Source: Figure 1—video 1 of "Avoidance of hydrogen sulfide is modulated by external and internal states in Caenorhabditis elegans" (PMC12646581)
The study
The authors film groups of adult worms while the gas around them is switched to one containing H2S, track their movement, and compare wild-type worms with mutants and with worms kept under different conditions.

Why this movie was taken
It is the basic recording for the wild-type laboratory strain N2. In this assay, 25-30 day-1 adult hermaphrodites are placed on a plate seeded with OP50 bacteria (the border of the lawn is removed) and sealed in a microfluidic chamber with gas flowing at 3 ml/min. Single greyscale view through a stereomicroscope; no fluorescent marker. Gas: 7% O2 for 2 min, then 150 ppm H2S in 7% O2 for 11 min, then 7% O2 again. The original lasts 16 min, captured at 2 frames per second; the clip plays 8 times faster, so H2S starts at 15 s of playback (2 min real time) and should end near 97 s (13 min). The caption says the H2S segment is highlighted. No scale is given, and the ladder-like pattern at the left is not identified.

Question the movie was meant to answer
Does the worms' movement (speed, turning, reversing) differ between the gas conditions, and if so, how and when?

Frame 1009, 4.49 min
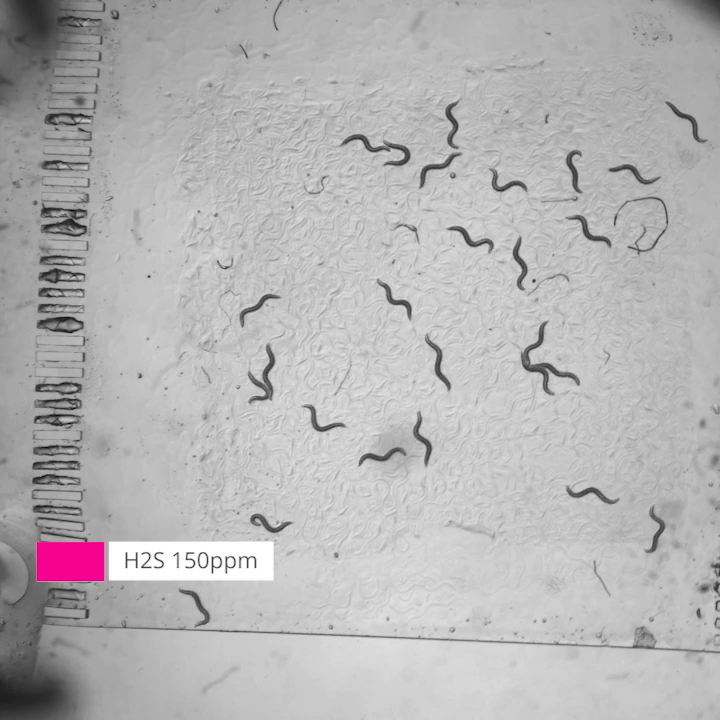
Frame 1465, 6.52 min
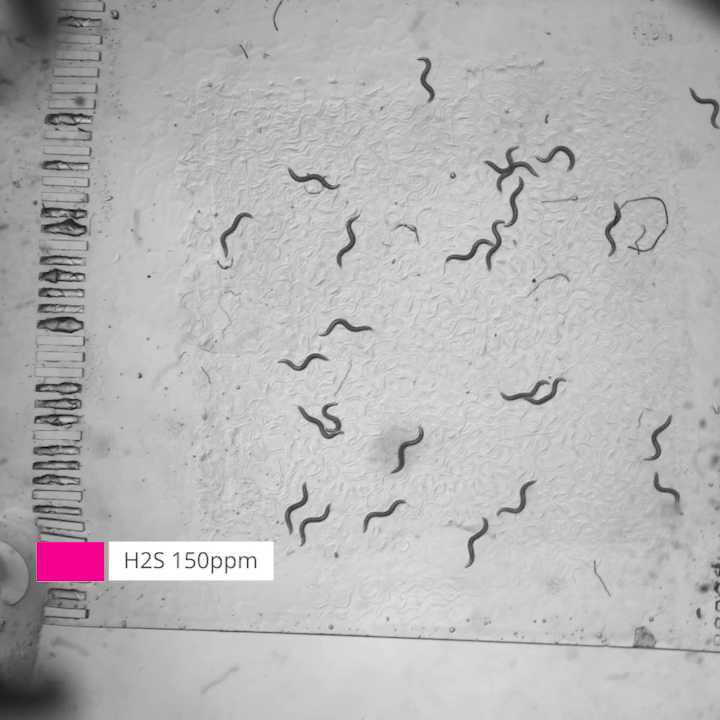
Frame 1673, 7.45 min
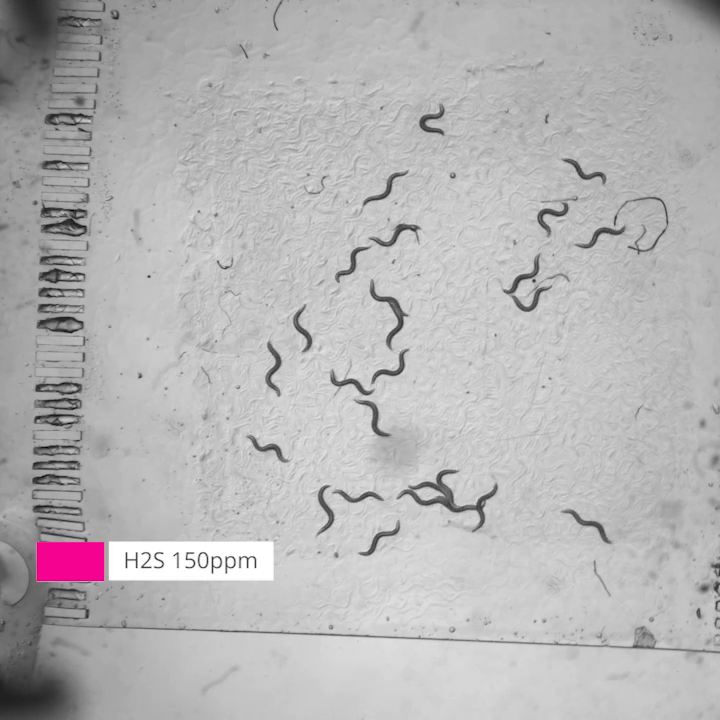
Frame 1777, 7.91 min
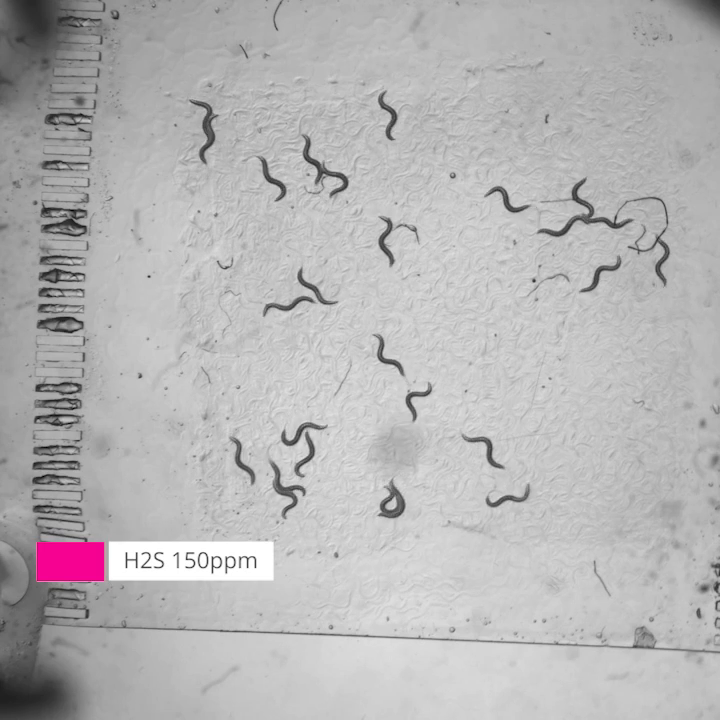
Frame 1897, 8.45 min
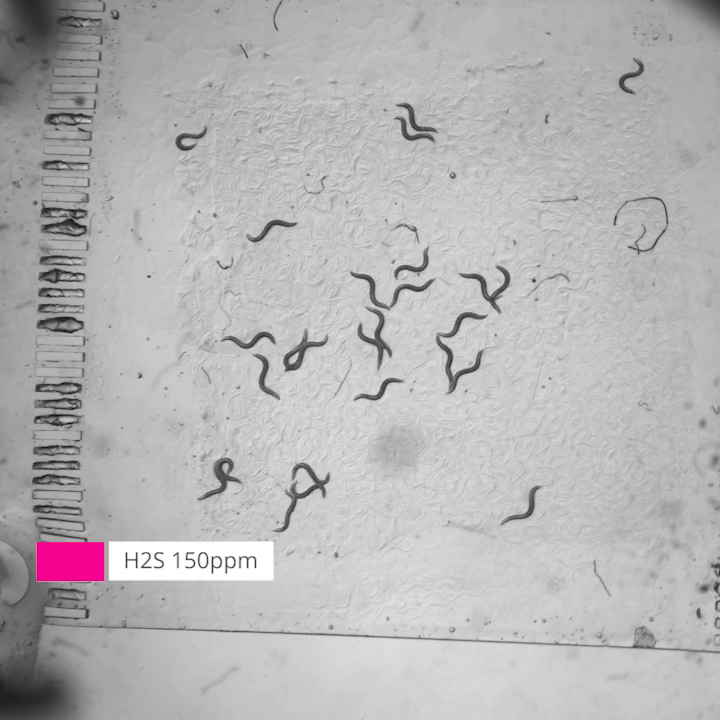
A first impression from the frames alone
Sharp turning leads forward speed at both the start and the end of the H2S response. Seen in frames (measured in the notes): tight coils rise from about 3.2 min while crawling is still near 0.06 body lengths per second, and speed reaches half its gain near 4.2 min. At the end, coils of isolated worms nearly stop by about 14.0 min while speed is still 0.16-0.19, and speed falls only between 14.4 and 15.0 min. A simple speed-turn coupling, in which fast worms fold more, would not give fast worms without coils at 14.0-14.4 min. Inference: turning may follow a quicker or more sensitive signal, such as sensory input or the rate of gas change, while speed follows a slower internal one such as mitochondrial sulfide load or a neuromodulatory roaming state. The order at offset argues against two thresholds on one shared signal: a low-threshold turning response should start first but stop last, unless turning also adapts. The difference in kinetics is therefore the interesting part.

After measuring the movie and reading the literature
Worms stop coiling before slowing after toxic gas
In a single recording of about 25 worms, sharp coiling reached its full rate before crawling speed did under hydrogen sulfide, and at the end it stopped about 40 seconds before speed had half fallen; whether this repeats is untested.

Two tests this claim needs could not be run: a second recording and a measured gas trace. What follows is one group of worms, one onset and one offset.

Worms that meet hydrogen sulfide crawl faster and fold into tight coils (omega turns). The first reader proposed that folding leads speed at both ends. I segmented and linked the worms in 600 frames and counted coils of isolated worms: 202 events.

At onset the lead is real for the rise but not for the first movement. Coils are near their plateau rate by 3.4-4.2 min, when speed has made about a third of its gain; speed is half risen at 4.2 min. The half-rise lead is 0.96 min, 95% 0.65-1.79 within this recording. It survives counting per distance crawled and removing frames next to coils. But speed is already slightly raised at 2.7-3.2 min, with coils in 3 of 399 worm-frames, and the 10% times cannot be separated.

At offset the last isolated coil is at 13.98 min. Speed holds until about 14.2 min and is half lost at 14.62. The coil-free time at full speed is barely longer than the longest chance gap, 0.21 min, and by eye contact tangles still held a coil at 14.0 and a hairpin at 14.24. Looser bend cut-offs do not stop cleanly. The firmer result is the loop: at similar mean speeds 43 of 787 worm-frames are coils while speed rises, 0 of 402 while it falls. Simple speed-turn coupling cannot give this, nor can position alone.

The best reading is a steep turning drive and a slower speed drive. CO2 removal is known to suppress omegas in fast worms, with AFD involved; low oxygen gives turns, then speed. A single signal with speed lagging behind it fits almost as well. The sensory-versus-mitochondrial split is untested, and the paper itself doubts direct sensing. Mutants that lose speed but keep omegas (egl-21, vhl-1) show only that the outputs can be separated.

Fig. 1A-B plots both traces. By eye it shows the same half-time order at both ends, but speed starts first and omegas fade during the fall. Other wild-type panels vary and do not settle it. The label (to 14.30 min) and caption (13 min) disagree, so no latency to the switch can be given.

This is a new case of a known kind. Plotting omegas and speed per recording from the authors' existing N2 assays would settle it.

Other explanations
1. One shared signal, with speed a low-pass or inertial copy of it: same order at both ends without two signals. Not excluded, about 0.35. In its favour: simplest. Partly against: mutants that lose speed but keep omegas, though that could act downstream. Pure locomotor inertia is too fast an explanation by inference: after a switch to 1% O2, plotted speed rises and falls mostly within about a minute (Fig. 5-supp 1C, D, J, M).
2. Slow gas exchange plus two thresholds on one unfiltered signal: predicts start first, stop last. Contradicted by the half-times unless turning adapts. About 0.05.
3. Speed-turn coupling (fast worms fold more): rejected here; 43/787 vs 0/402.
4. Lawn-edge turning: coils lie further from the group centre (3.35 vs 2.84 body lengths, P=1.6e-14), so many may be edge returns. At 14.0-14.8 min worms move outward (3.13-3.60) and still do not coil, so position alone fails; a changed edge response remains possible.
5. Chance or counting for the FULL-speed gap: about 0.3, given plateau gaps to 0.21 min and coils in tangles. It does not remove the half-time lead.

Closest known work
Nearest: PMC3115024 (passages opened): 5% to 0% CO2, off food, gives acceleration together with suppression of reversals and omegas; AFD loss reduces the omega suppression. Same: omegas suppressed on removal of a noxious gas while worms are fast. Differs: CO2, off food, speed rises at removal.

PMC9249223 (passages opened): same kind of assay with 1% O2; turning bout, then sustained speed. Same: turning first at onset. Differs: transient turning, response in seconds, no offset order in the passages read.

PMC13277833 preprint (passages opened): parallel integrators with second-to-minute timescales control separate features of an aversive state. Same idea; repeated ASH stimulation, not H2S.

PMC3868554 (passages opened): AFD reports direction and rate of CO2 change; no turn-speed lag in passages read.
PMC4440410 (search abstract only): tonic arousal at 21% O2.
PMC12646581 (source): plots both traces.

Left as new: the turn-speed loop for H2S in N2 on food, in one recording.

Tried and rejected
- Coils only track speed or distance: rejected.
- Coils depress measured speed and so create the lag: rejected; half-time unchanged.
- Turning starts first: not supported.
- The full-speed coil-free gap as evidence on its own: too close to chance gaps and to coils in tangles.
- Looser bend cut-offs and path angle: noisy, no clean stop.
- On-screen label as switch time: disagrees with caption and lags behaviour.
- Reversals not scored. Checks ended in script errors; only the printed part of a check is used.

